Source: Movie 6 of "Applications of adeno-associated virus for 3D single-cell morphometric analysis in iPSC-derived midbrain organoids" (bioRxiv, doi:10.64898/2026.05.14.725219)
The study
The authors use adeno-associated viruses (AAVs) carrying fluorescent reporters to label neurons and astrocytes in living human midbrain organoids grown from control iPSC lines, then image them by confocal microscopy and reconstruct single cells in 3D.

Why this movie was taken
It is part of the time-lapse work, following one randomly selected astrocyte inside a larger organoid region. The organoid was transduced with AAV2/Retro-gfaABC1D-eGFP, an astrocyte reporter (green), and imaging began 7 days later. Green shows cells expressing eGFP; the yellow outlined surface is the software reconstruction of the selected cell. The small bright yellow marks within it are not explained. Single panel, no treatment; the cell line and organoid age are not stated for this recording. The full recording has 41 time points over 72 h, by protocol every 15 min for 2 h, then every 2 h; this file has 40 frames. The printed clock (0 to 39 s) appears to count frames rather than real time. Scale bar 20 µm.

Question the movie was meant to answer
What, if anything, happens to the shape and position of this single labelled cell over the recording?

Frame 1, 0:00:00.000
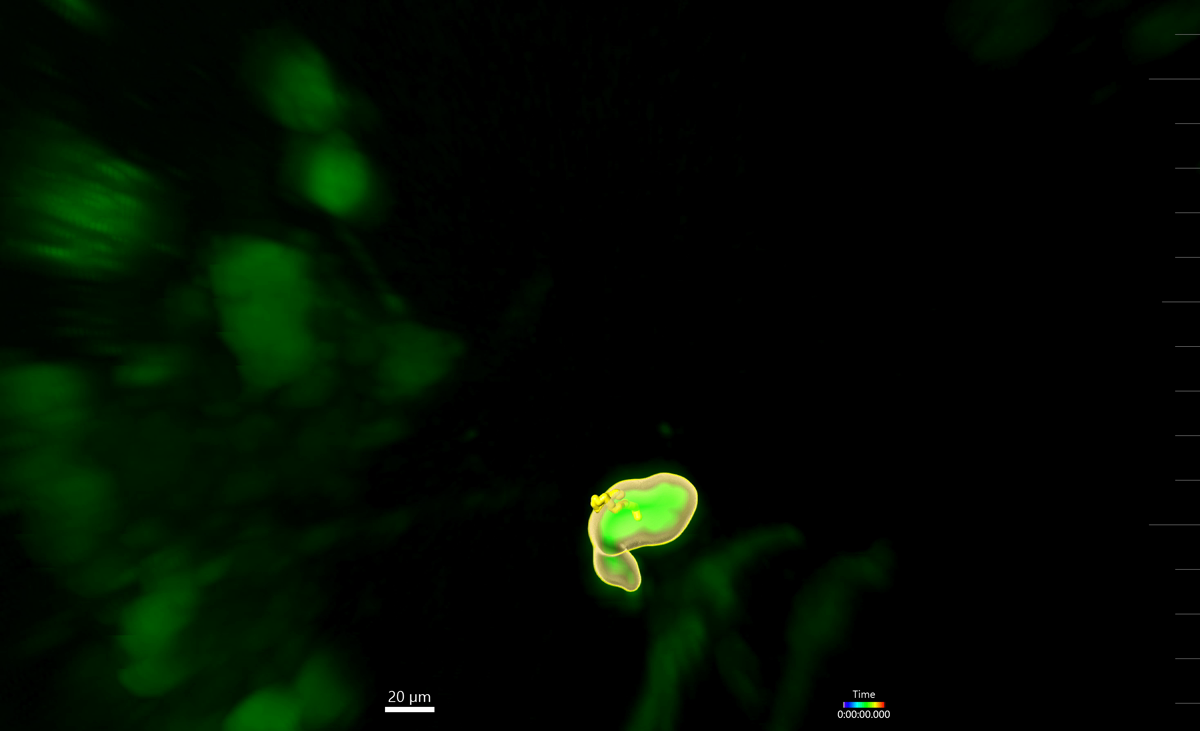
A human midbrain organoid grows from iPSCs into a mix of neurons and glia, and this movie follows one cell from its astrocyte lineage. The AAV delivers a genome that usually persists as an episome in non-dividing cells. The compact GFAP-derived promoter gfaABC1D favours astrocytes, although AAVs built with it can also switch on in some neurons, at least with a Cre cargo in mice (PMC10654773). The eGFP signal reports promoter activity and fills the cytoplasm, outlining the cell. In brain tissue, astrocytes extend fine branches that contact synapses and vessels, and they remodel them through actin turnover over minutes to hours. Immature or reactive astrocytes can also change shape or shift position. The recording asks whether this cell does any of that over about three days.

At the start, a week after transduction, the cell already expresses eGFP strongly, far above its dimmer, blurred neighbours, which may carry fewer vector genomes, have weaker promoter activity or lie deeper. It is compact rather than star-shaped: a rounded body roughly 48 µm long and 30 µm wide bears one short, blunt lobe. That lobe could be a stubby process, or an adjoining cell merged into the reconstruction. Thin branches may be too dim for the smooth surface to capture, so the simple outline does not prove immaturity. Elongated labelled profiles nearby are probably processes or stretched cells. One frame cannot show movement.

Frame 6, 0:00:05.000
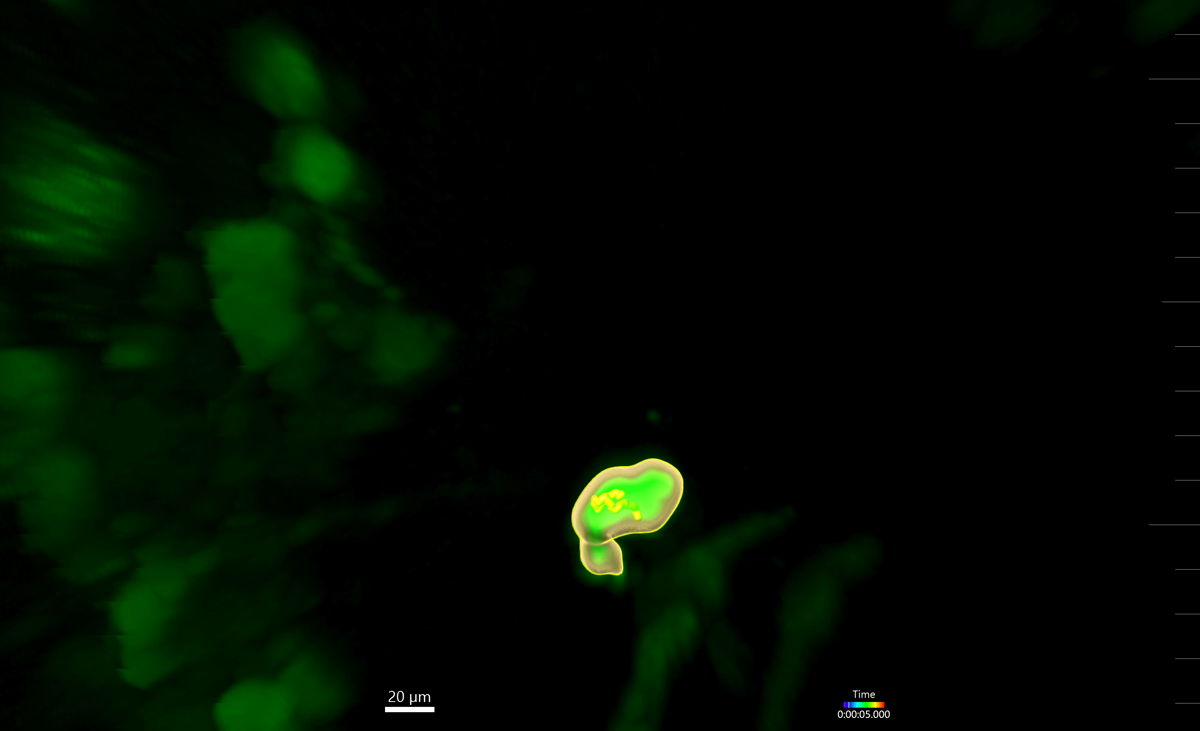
The astrocyte is being carried along with its tissue more than it is crawling: it shifts about 8 µm, while labelled neighbours and a small speck beside it shift roughly 4–8 µm in broadly the same direction. The organoid is probably settling, slowly deforming or drifting on the stage. If the 15-min protocol applies, this spans about 75 min.

The cell's own change is small. Its blunt lobe shortens by only about 2 µm while the body keeps its length and becomes slightly more bent, with a shallow dip along the side opposite the lobe. This could be slight actomyosin-driven retraction of a stubby process, but so small a change could equally come from tilting, or from the reconstruction losing a dim tip. eGFP still fills the body strongly and the outline stays smooth, without obvious blebbing or fragmentation.

The small marks stay almost fixed while the cell slides beneath them, so they are probably a software track of its position rather than organelles.

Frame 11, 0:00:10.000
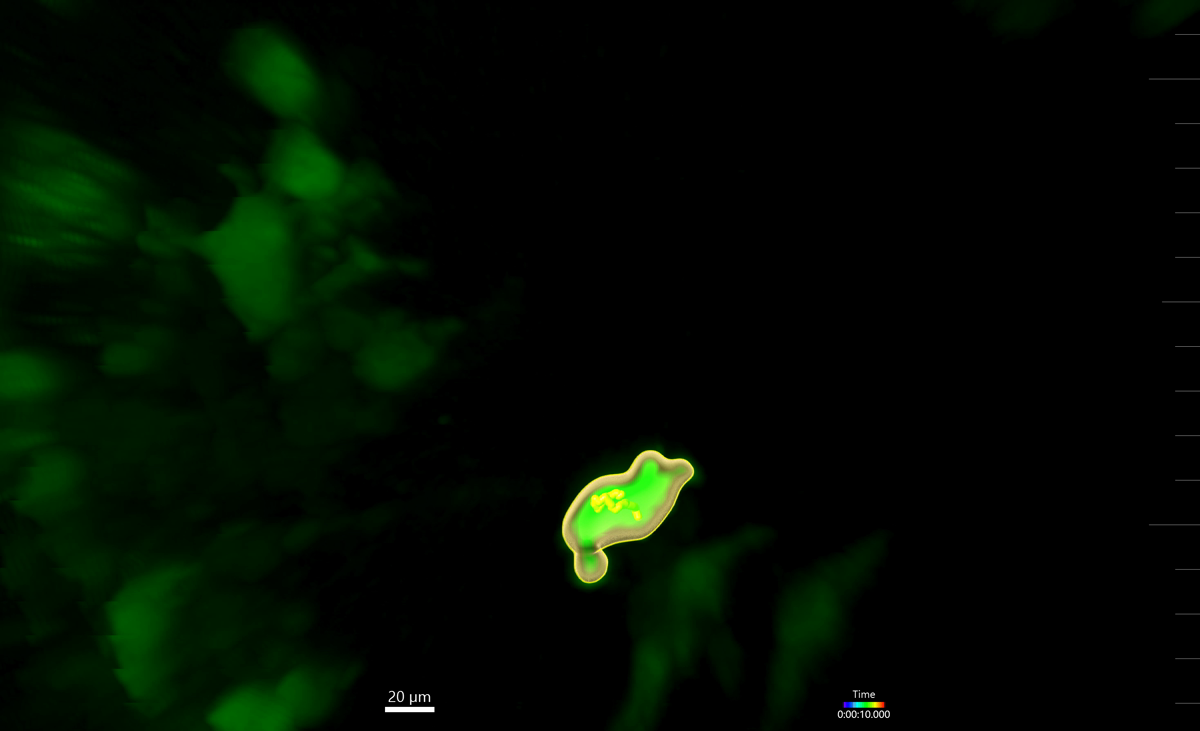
The astrocyte is now changing shape rather than just being carried along. Its two ends move apart, lengthening the body by several micrometres, which drift alone would not do. At the end opposite the lobe, the smooth outline is replaced by two short protrusions. The lobe becomes a narrower, rounded knob on a tight neck, so its earlier slight shortening was not the start of complete withdrawal. Local actin-driven extension at one end and contraction at the other would fit, though rotation or re-segmentation of dim edges could contribute.

The first sign is a tiny eGFP tuft poking past the far end at clock 7; otherwise little changes until 8, then most of the remodelling appears by 9. By protocol the interval lengthens to 2 h near there, so this is probably hours of gradual change seen in one step, not a sudden burst. The large labelled neighbour also becomes angular, and thin processes appear around it, suggesting remodelling is not unique to this cell, although a focus or tissue shift could reveal some of them.

The body remains intact and strongly eGFP-positive, with little net displacement.

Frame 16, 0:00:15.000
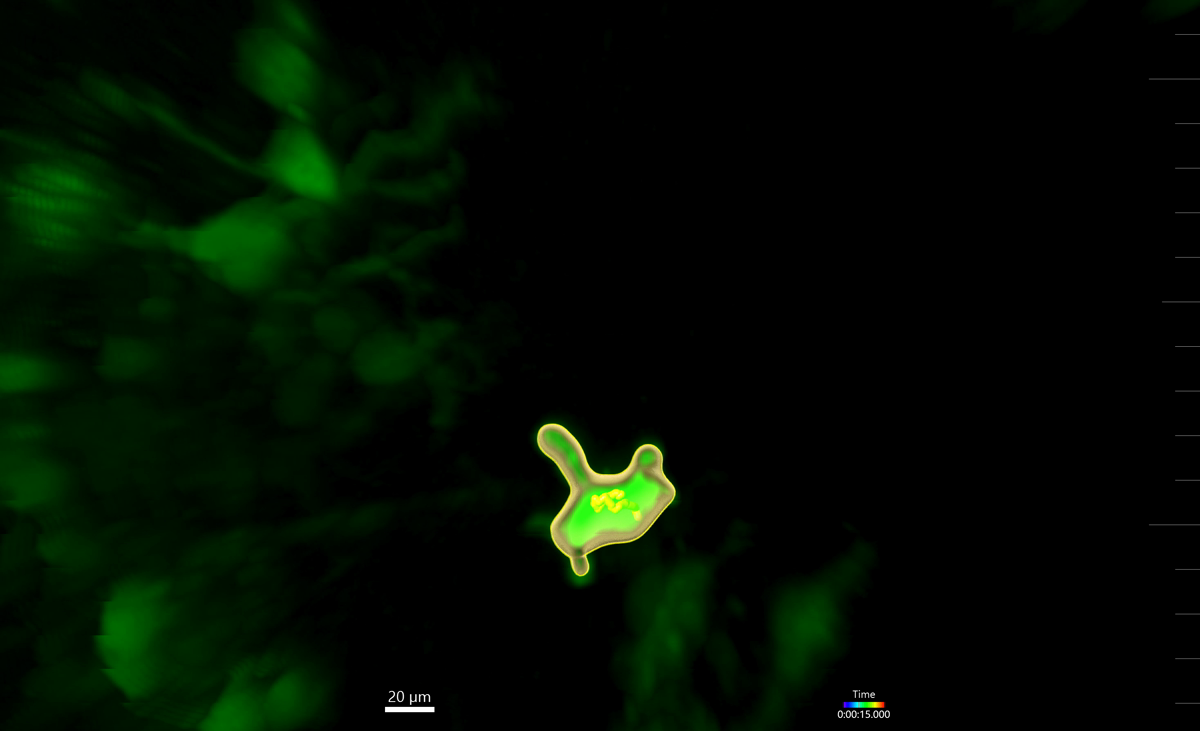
The astrocyte is now growing a true process. Its flank shows nothing until clock 12, bears a bud of about 10 µm at 13, and by 15 carries an arm about 25 µm long pointing toward the labelled neighbours. If frames are 2 h apart, the tip advances a few micrometres per hour, plausible for actin-led extension stabilised by microtubules. eGFP fills the arm and at clock 14 reaches past the reconstructed tip, so the surface is not inventing it, though its thickness depends on thresholding.

Elsewhere the cell keeps reshaping: the far-end protrusions change form repeatedly and leave one knob, while the old lobe thins. The lobe may be retracting, but a dim eGFP halo around it means some loss could be segmentation. The body shifts only a few micrometres, so this is branching more than migration.

Nearby cells extend branched processes progressively into the open space, strengthening the case for shared remodelling; what drives it is unknown.

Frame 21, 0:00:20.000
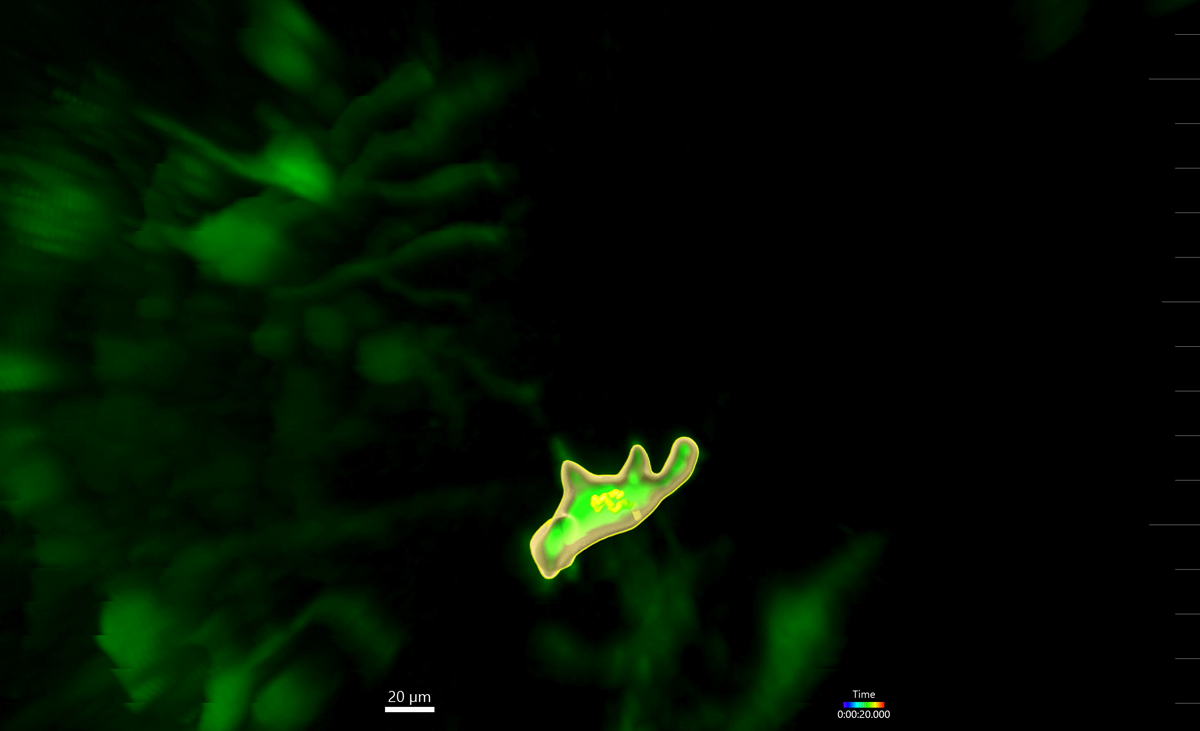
The astrocyte is redistributing its processes around a body that stays nearly in place. A new arm grows steadily from the corner of the far end, beside the older knob: eGFP first pokes out at clock 16, and by 20 the tip has advanced about 20 µm, or roughly 2 µm/h at 2-h frames. That pace suits continued actin- and microtubule-based outgrowth.

The first arm narrows and its outline fluctuates, then drops to a stub at 20. Faint eGFP still runs about 10 µm beyond the stub but ends about 10 µm short of where the arm reached at 19, so the arm is probably both pulling back and thinning below the surface threshold. A neighbour's thin process had come within about 10 µm of its tip by then, but contact is not resolved.

The old lobe refills into a broad, eGFP-rich end, so its earlier thinning was not lasting withdrawal. A dim seam and curved edge at its base could mean it overlaps the body in depth, or that an adjoining cell is included.

Nearby cells' processes advance at a similar pace, again suggesting tissue-wide outgrowth.

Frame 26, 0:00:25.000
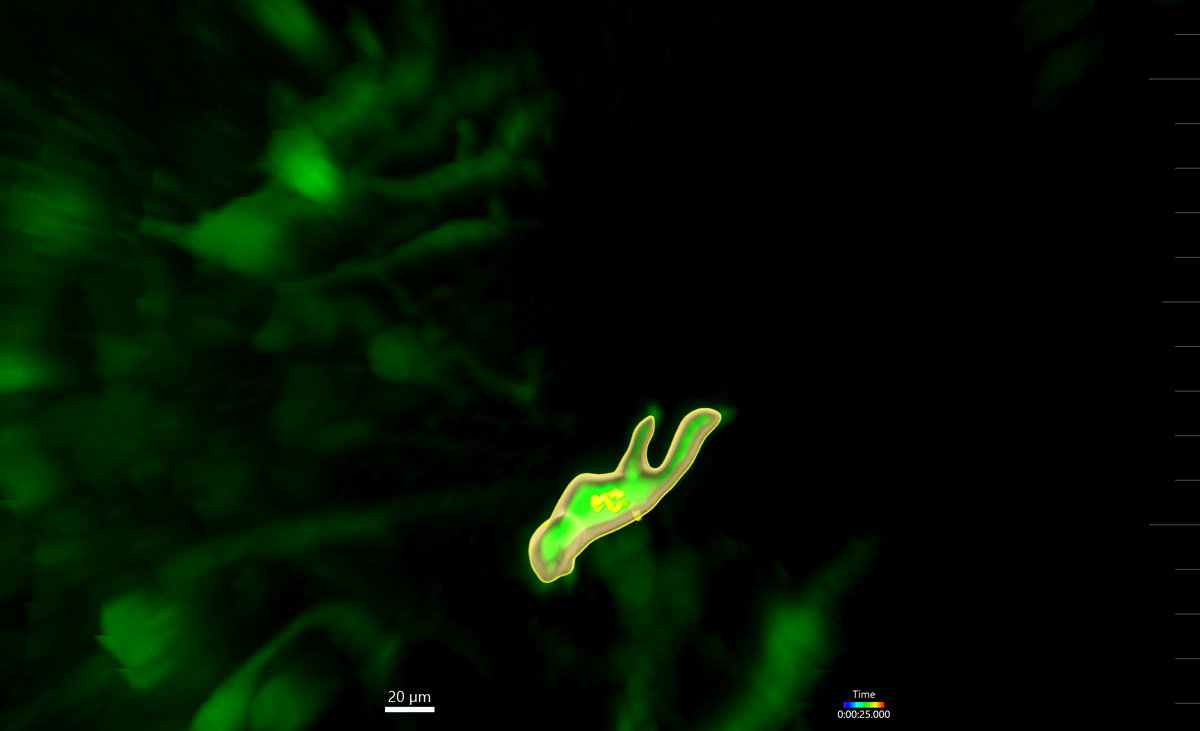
The astrocyte is becoming more polarised: it withdraws its flank arm while lengthening two roughly parallel processes at the far end. The flank stub flattens into a low shoulder by clock 23, and the faint eGFP beyond it has gone even earlier, so that arm has now been taken back completely. Its approach to the neighbour's thin process, whose main tip stays put, left no lasting visible link.

The two far-end tips advance about 13 µm (inner) and 15 µm (outer), roughly 1.5 µm/h if frames are 2 h apart. The outer one gains most between 24 and 25, while the inner one lengthens unevenly, partly because its thin tip slips in and out of the reconstruction. Local actin-driven growth with microtubule support, and retraction where that support is lost, would fit. The fork could resemble a branched leading process, but the body does not follow, so migration is not shown.

Neighbouring cells now mainly sprout side branches near existing tips, including a very faint one that starts toward the selected cell at 25, and gain little ground, so outgrowth is no longer uniform across the tissue.

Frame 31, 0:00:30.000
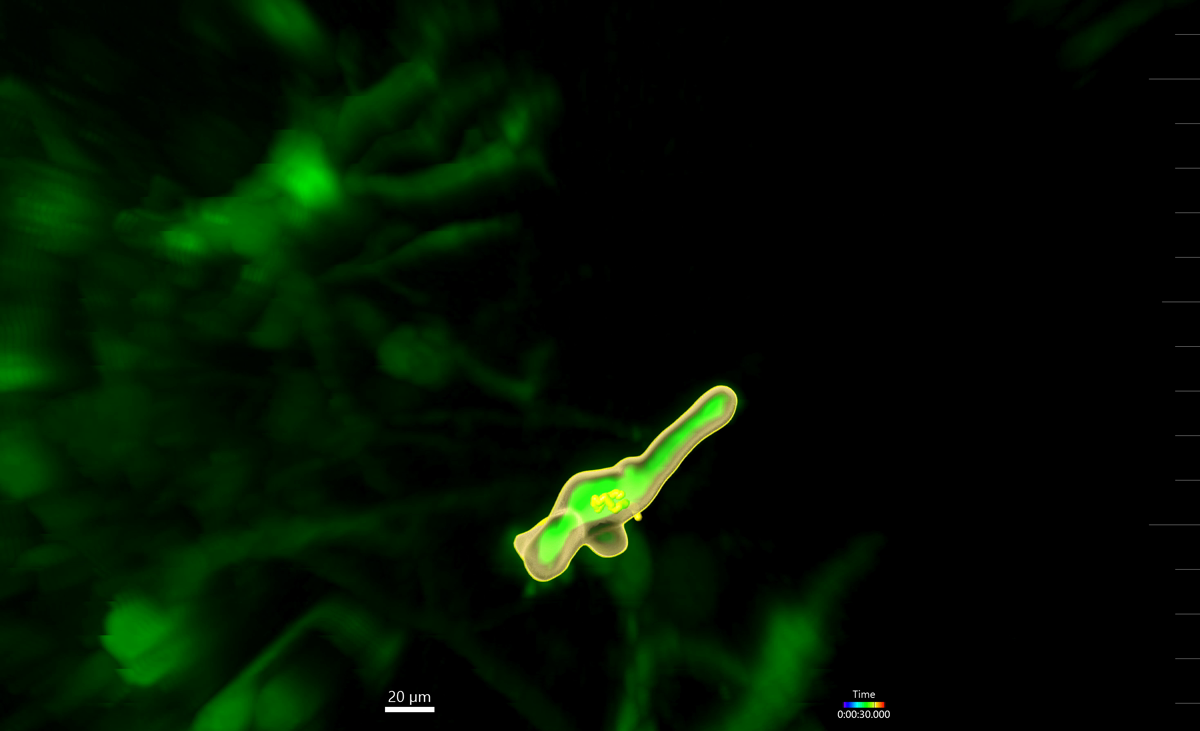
The astrocyte resolves its fork by keeping one process and withdrawing the other. The inner arm shortens slightly at clock 26, collapses to a nub at 27, then stays a low shoulder. Losing about 12 µm in one probable 2-h step is much faster than its growth, as expected if cytoskeletal support fails and actomyosin pulls the arm in. The outer arm straightens, fills with eGFP and advances about 10 µm by 30, mostly by 28; its tip then swings with little gain. The body remains in place, so this is still process selection rather than demonstrated migration.

The collapse coincides with an arrival: a neighbour's very faint thin process lengthens toward the cell, enters the gap left by the inner arm at 27 and abuts the surviving shaft by 28–30. It might trigger the withdrawal, fill vacated space, or simply overlap in depth.

The dim bulge beneath the body probably isn't new growth. It starts as a detached surface fragment at 27 over a faint labelled structure, then joins the cell at 28, suggesting a segmentation merger. A small corner on the old lobe at 29–30 may be a new protrusion.

Farther off, a bright compact cell overlapping a larger, dimmer one also becomes active: a blunt extension emerges between them at 29 and mostly goes by 30, when short bright patches appear on another side.

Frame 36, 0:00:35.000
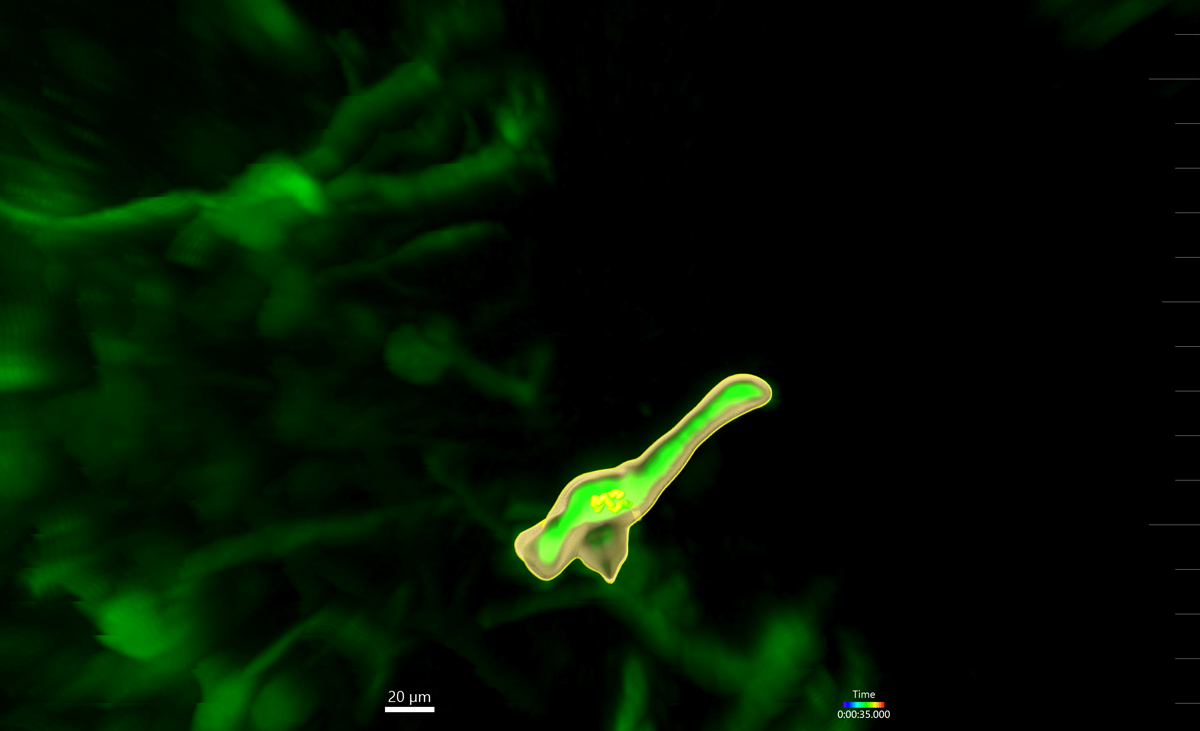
The astrocyte's surviving process resumes outgrowth after a pause, making the cell more strongly polarised. The tip barely moves through clock 33, then advances about 12 µm by 35, or roughly 3 µm/h if frames are 2 h apart, and bends as it goes. The shaft behind it slims while eGFP stays dense near the tip. Renewed actin assembly and adhesion along a microtubule-supported shaft would fit. The withdrawn arm's shoulder smooths away, the neighbour's faint process beside the shaft fades from view, and the body still does not follow.

The curved seam at the old lobe disappears by 31, leaving eGFP continuous with the body, so my suggestion of an adjoining cell there is less likely. The dim underside bulge enlarges and becomes pointed at 34–35, but carries little eGFP and overlies changing neighbour processes; it remains probably a segmentation merger.

The neighbouring bright and dim pair builds a long process in stages: several short blades of eGFP point outward at 31, one ribbon reaches a few tens of micrometres by 32, and by 33 a continuous process extends to the edge of the view, some 80 µm away. This looks like exploratory outgrowth settling on one process, although the last step is so large that part of it probably shifted into view.

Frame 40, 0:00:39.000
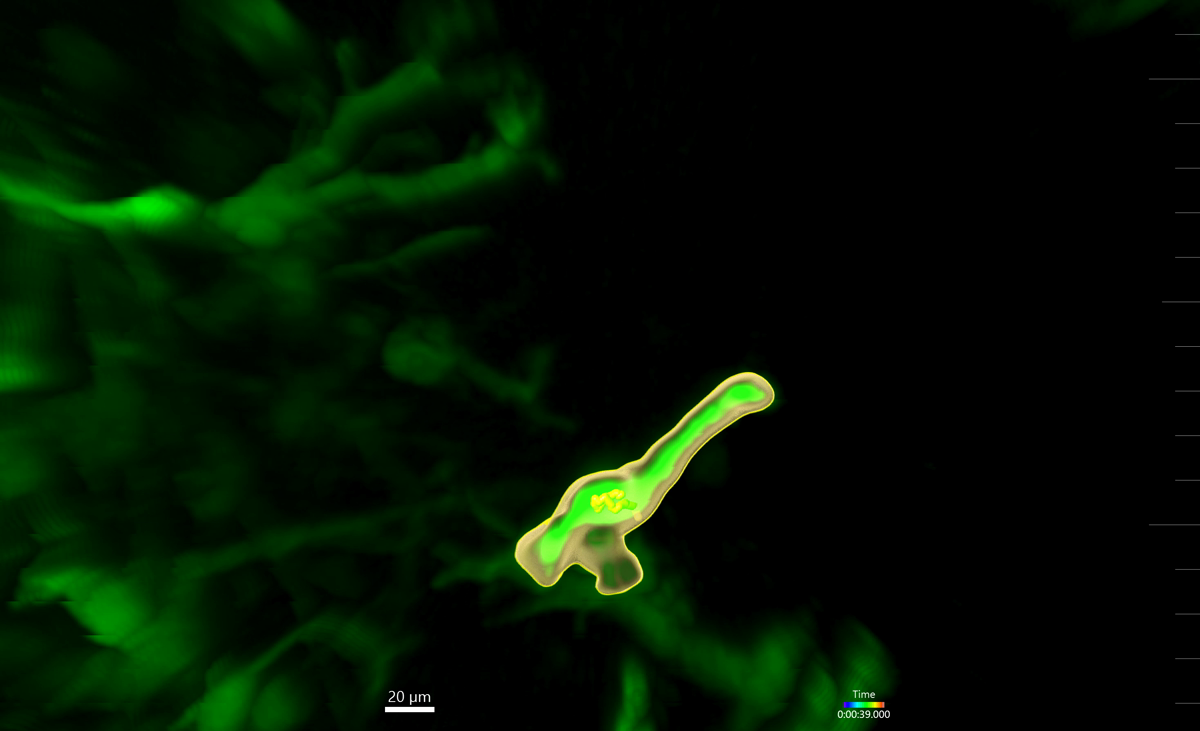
The selected astrocyte has paused again, holding its polarised shape: over the last four frames its long process gains only a micrometre or so, stays filled with eGFP, and the body does not advance. The underside bulge lengthens slightly and turns blunt. It contains faint eGFP but still lies over neighbouring processes, so growth and segmentation merger remain hard to separate. Across the recording, this cell repeatedly extends and withdraws processes with little migration of its body.

The neighbouring pair now separates. The bright, compact cell body slides about 50–60 µm along the long process, leaving behind the dimmer branched cell that stays put, which rules out simple drift. It covers roughly 10–13 µm per step at first, then nearly 20, or 5 to 10 µm/h at 2-h frames. This resembles the soma translocation of migrating neurons, in which a leading process extends first and tension along it, actomyosin and dynein then move the cell body (PMC7490296), although no nucleus or motor is labelled here and the cell's identity is unknown.

